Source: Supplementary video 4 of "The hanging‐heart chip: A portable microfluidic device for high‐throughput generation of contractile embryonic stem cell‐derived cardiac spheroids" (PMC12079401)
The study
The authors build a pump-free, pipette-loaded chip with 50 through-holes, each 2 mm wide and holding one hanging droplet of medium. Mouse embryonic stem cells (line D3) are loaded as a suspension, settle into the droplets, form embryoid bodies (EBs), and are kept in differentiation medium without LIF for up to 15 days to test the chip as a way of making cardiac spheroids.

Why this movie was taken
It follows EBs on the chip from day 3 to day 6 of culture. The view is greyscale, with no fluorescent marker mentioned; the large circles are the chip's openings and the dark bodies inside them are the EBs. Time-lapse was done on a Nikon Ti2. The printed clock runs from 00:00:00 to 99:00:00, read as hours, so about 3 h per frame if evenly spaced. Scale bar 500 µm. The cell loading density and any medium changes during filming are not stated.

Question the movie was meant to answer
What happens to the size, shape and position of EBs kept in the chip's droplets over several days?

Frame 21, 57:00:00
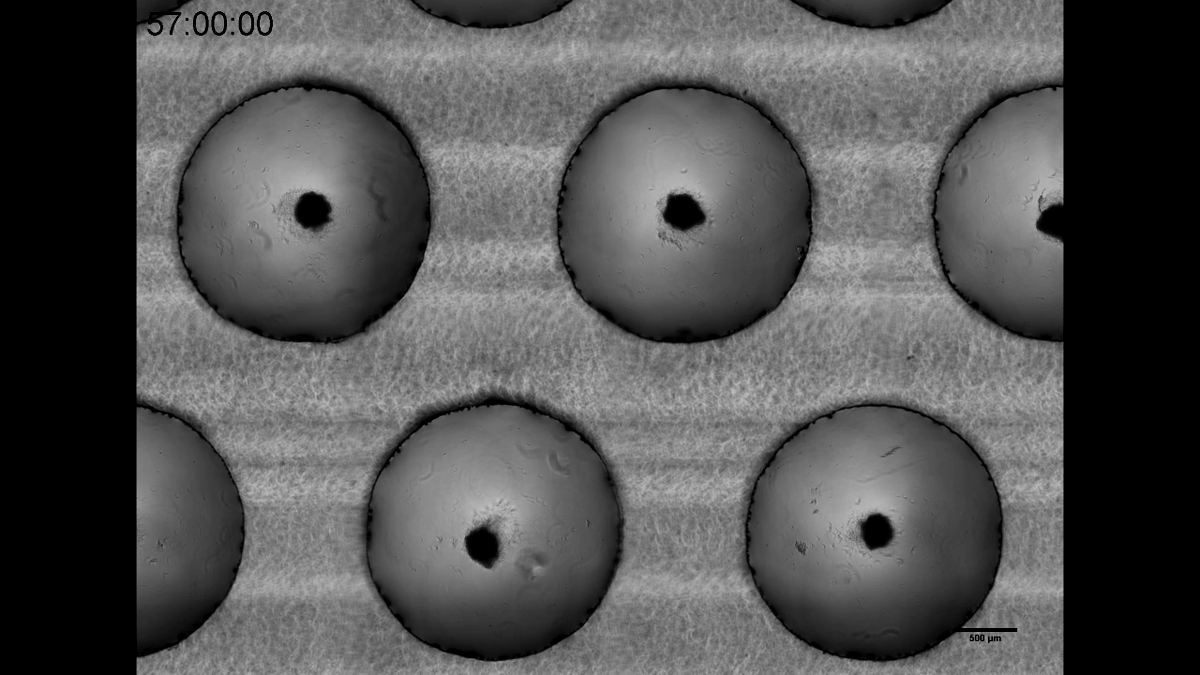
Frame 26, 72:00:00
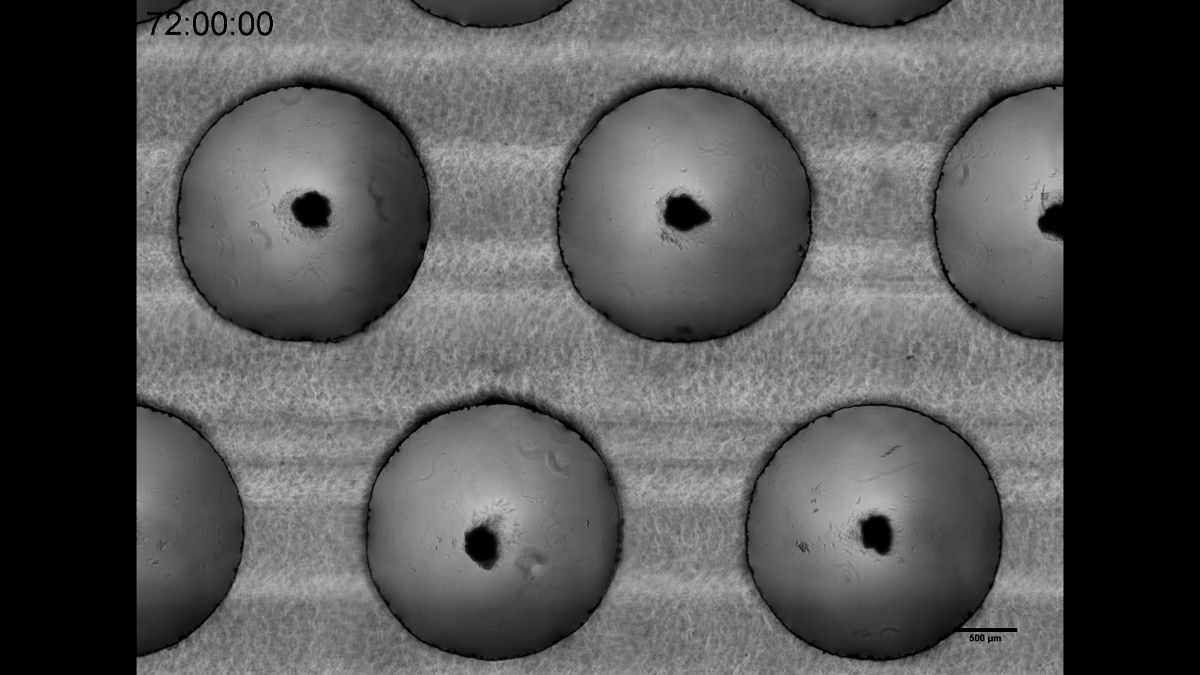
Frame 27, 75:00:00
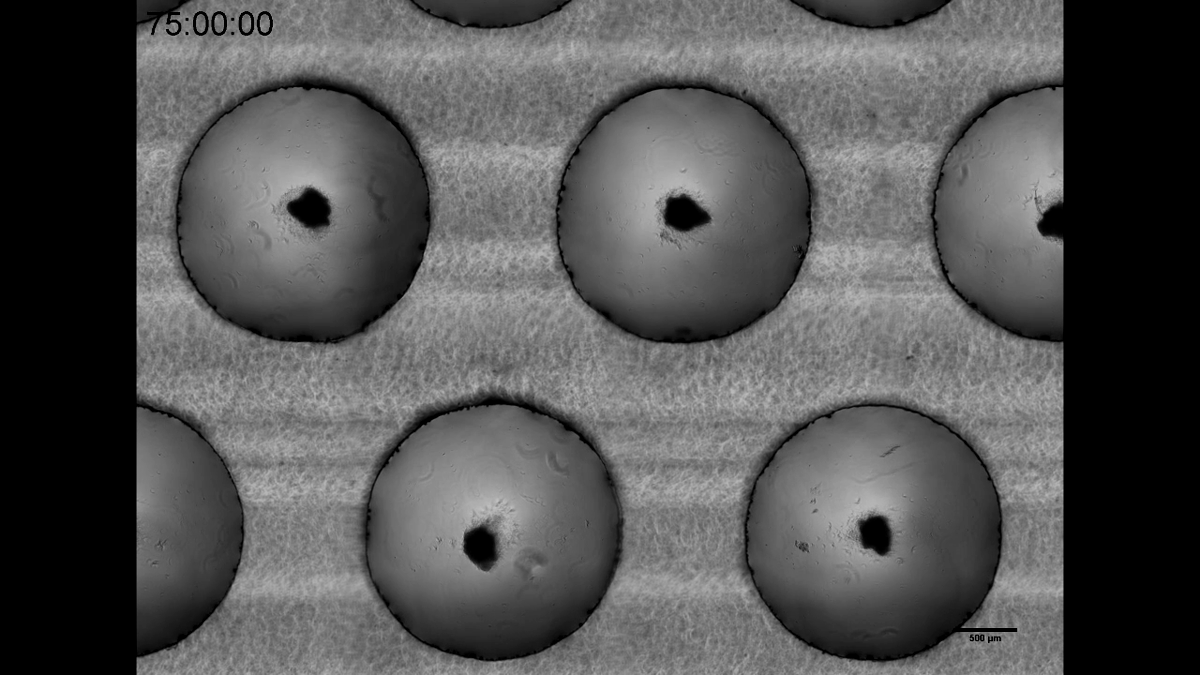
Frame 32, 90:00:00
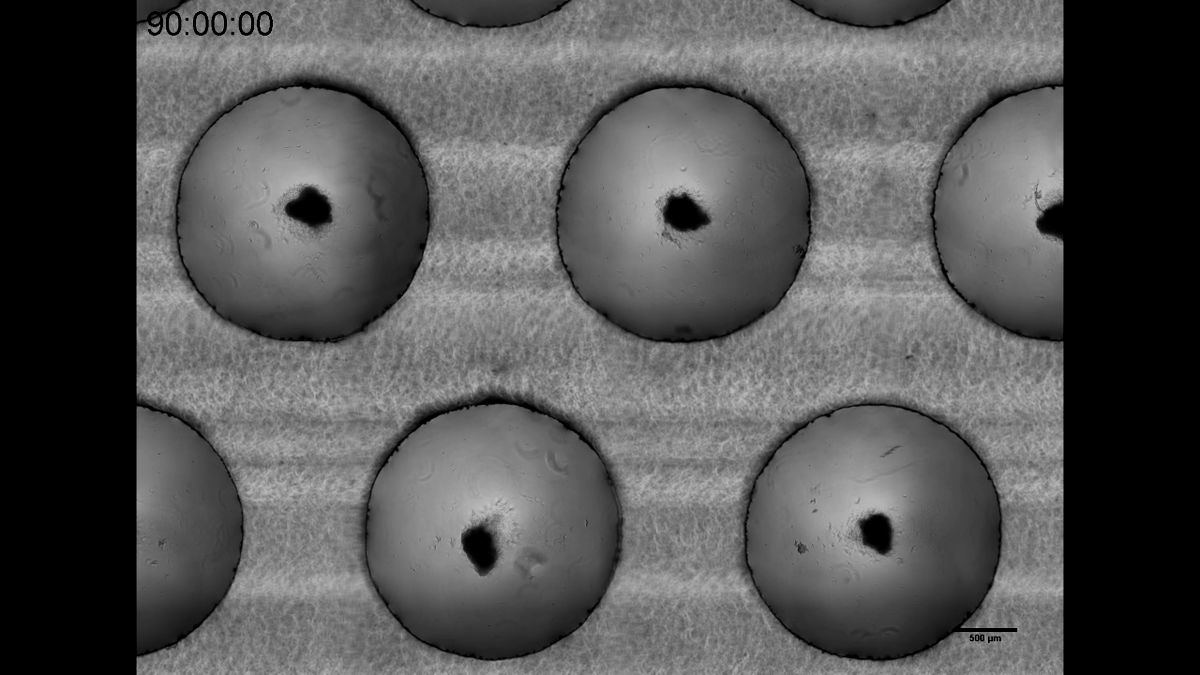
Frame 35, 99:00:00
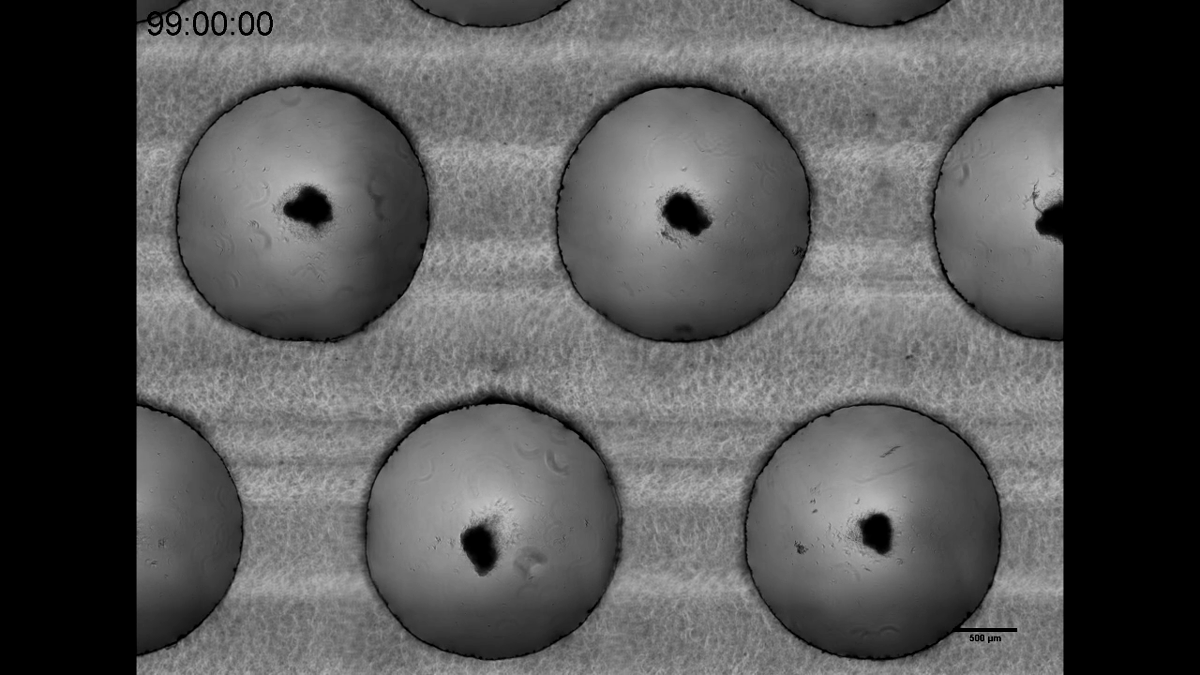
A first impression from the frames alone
Near-round EBs break symmetry late and droplet by droplet, and three narrow as they lengthen. Frames: compact EBs of about 275-295 µm become tapered or lobed bodies about 330-400 µm long. Main onsets fall between about 51 and 81 h, and the short axis shrinks by about 15-20 µm in three of four. Knowledge: mouse ES aggregates can elongate without a localized cue, but ordinary EBs in plain differentiation medium are usually described as rounding up and enlarging. Inference: this could be spontaneous gastruloid-like axial elongation in a simple hanging drop. Uneven growth, rolling of an already uneven body, or surface fraying also fit, and no marker shows tissue identity.

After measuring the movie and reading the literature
Round stem-cell balls sprout one-sided lobes late
In one movie of one chip, all four measurable balls of mouse stem cells hardly grew for about two days and then each pushed out a one-sided lobe at its own time; whether this is the start of a body axis or just uneven growth was not tested.

The two tests that would decide the meaning, a side or 3D view and a tissue marker, cannot be run on this movie. What follows is shape only, from one chip.

All four measurable embryoid bodies, plus one at the edge judged by eye, lose their shape late. They begin at 273-291 um equivalent diameter. Three of four are almost circular; the lower-left one is oval from frame 1. For about 50 hours area hardly rises, and the lower-right one shrinks by about 11%. Then each changes at its own time: upper middle 54 h, lower left 57 h, lower right 63 h, upper left 72 h; the edge body is tapered by about 51 h. Final aspect ratios are 1.50, 1.57, 1.30 and 1.26.

Contours registered to the chip show a single main sector advancing 70-100 um while most of the outline stays put. The upper-left body also makes a second bulge. Focus, drift and threshold do not explain this. Three of four narrow by 8-9%, but much of that precedes lengthening in the lower-right body and part of it in the lower-left; only the upper-middle body narrows mainly while it lengthens. The reported pairing is weaker than written.

Cause is untested. Narrowing at near-constant estimated volume suits tissue rearrangement and argues against simple tipping, but the hidden dimension is unseen, interiors are clipped to black, and the advance is stepwise in three of four, which tilting could also give. I prefer local budding during ordinary serum differentiation (about 60%); gastruloid-like elongation is about 17%.

The paper measures circularity only at 24 and 48 h and cites this movie for continued culture. Figure 3a shows a budded, an oval and a near-round day-7 body, and Figure 3b irregular day-15 bodies. Supplementary photographs of day-7 and day-15 bodies were not seen. Figure 3d plots roughly 600-700 um by day 6, whereas these end at 276-319 um; imaging stress is possible but untested.

The nearest opened paper, PMC4302915, reports a small proportion of ovoid forms and no elongation in serum hanging drops after LIF removal. PMC4987683 shows Brachyury starting from one locus at variable times in such bodies. What remains new is a four-body time course of staggered, one-sided shape change. No opened movie covers these days; endpoint movies show lobed bodies in all three methods, one each.

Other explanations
(1) Spontaneous gastruloid-like axial elongation with convergence. About 17%. For: single tapered pole in 2 of 4 (UM, LL), narrowing in 3 of 4 at near-constant estimated volume. Against: aspect ratio 1.5 or more in only 2 of 4, one of which was already oval; narrowing largely precedes extension in LR and partly in LL; stepwise in 3 of 4; UL bilobed; no marker; serum hanging drops after LIF removal gave only some ovoids and no elongation in PMC4302915; aggregates without WNT activator rarely elongate in PMC9578691.

(2) Rolling or tilting of an already uneven body. About 12% as the main cause; may add to the steps. For: LL is uneven from frame 1 and its axis turns from about -16 to +18 deg; UM outline changes again at f34-35; single-frame jumps. Against: rigid tipping of a spheroid with a hidden long axis should keep the minor axis, yet it falls in 3 of 4; the opposite outline and nearby debris barely move. A triaxial body cannot be excluded.

(3) Stress, cell loss, fraying or tethering to debris. About 10%. For: near-flat area for 48 h against growth in Figure 3d; LR shrinks 11% over f5-f18; halo debris; LL is frayed with a softening outline; the edge EB carries a strand. Against: lobes are opaque and coherent; in LL the tip is opposite the frayed pole.

(4) Focus, drift, threshold or lens artefact. Below 3%.

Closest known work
Nearest opened: PMC4302915: mouse ES hanging drops in serum and LIF; after LIF removal a small proportion became ovoid with no further elongation (data not shown); authors say partial polarisation may be overlooked in EBs. Same kind of culture. What is left as new: a time course in which 4 of 4 serum hanging-drop EBs deform, aspect ratio 1.26-1.57, with staggered onsets. That is a shape description, not an axis.

PMC4987683 (opened): serum hanging-drop EBs of about 500 cells, later in microwells; Brachyury-GFP starts at a single locus with very variable onset. Same asynchrony and one-sidedness, but a reporter, not shape.

PMC9578691 (opened): hypoxia lets some aggregates elongate without added WNT activator. Relevant only if these EBs are oxygen-limited (not measured); defined gastruloid protocol, not serum drops.

PMC12319711 (opened): aggregates classed as ovoid, tear-shaped, budding, elongating, aspect ratio followed daily; same shapes, but with a CHIR pulse.

PMC5702072, PMC11607688, PMC4692741 (abstracts only): gastruloid axis or polarity without localised cues.

PMC6272923 (abstract only): microfluidic hanging-drop EB chip; not read for shape.

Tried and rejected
Focus, drift or stage-jump origin: rejected by registration and sharpness, except that the LL outline does soften. Threshold artefact for narrowing: rejected at three thresholds. A common flow or gradient direction: not supported, but two of four tips point roughly down and n=4 is too few to exclude it. Thickness from transmitted light: impossible, interiors are clipped to black. First crops missed the UL EB and the edge EB, redone in checks. Video 3 as a rounding control: its segmentation picks up loose material and confirms rounding in only 2 of 4, so it is not used as a quantitative control.

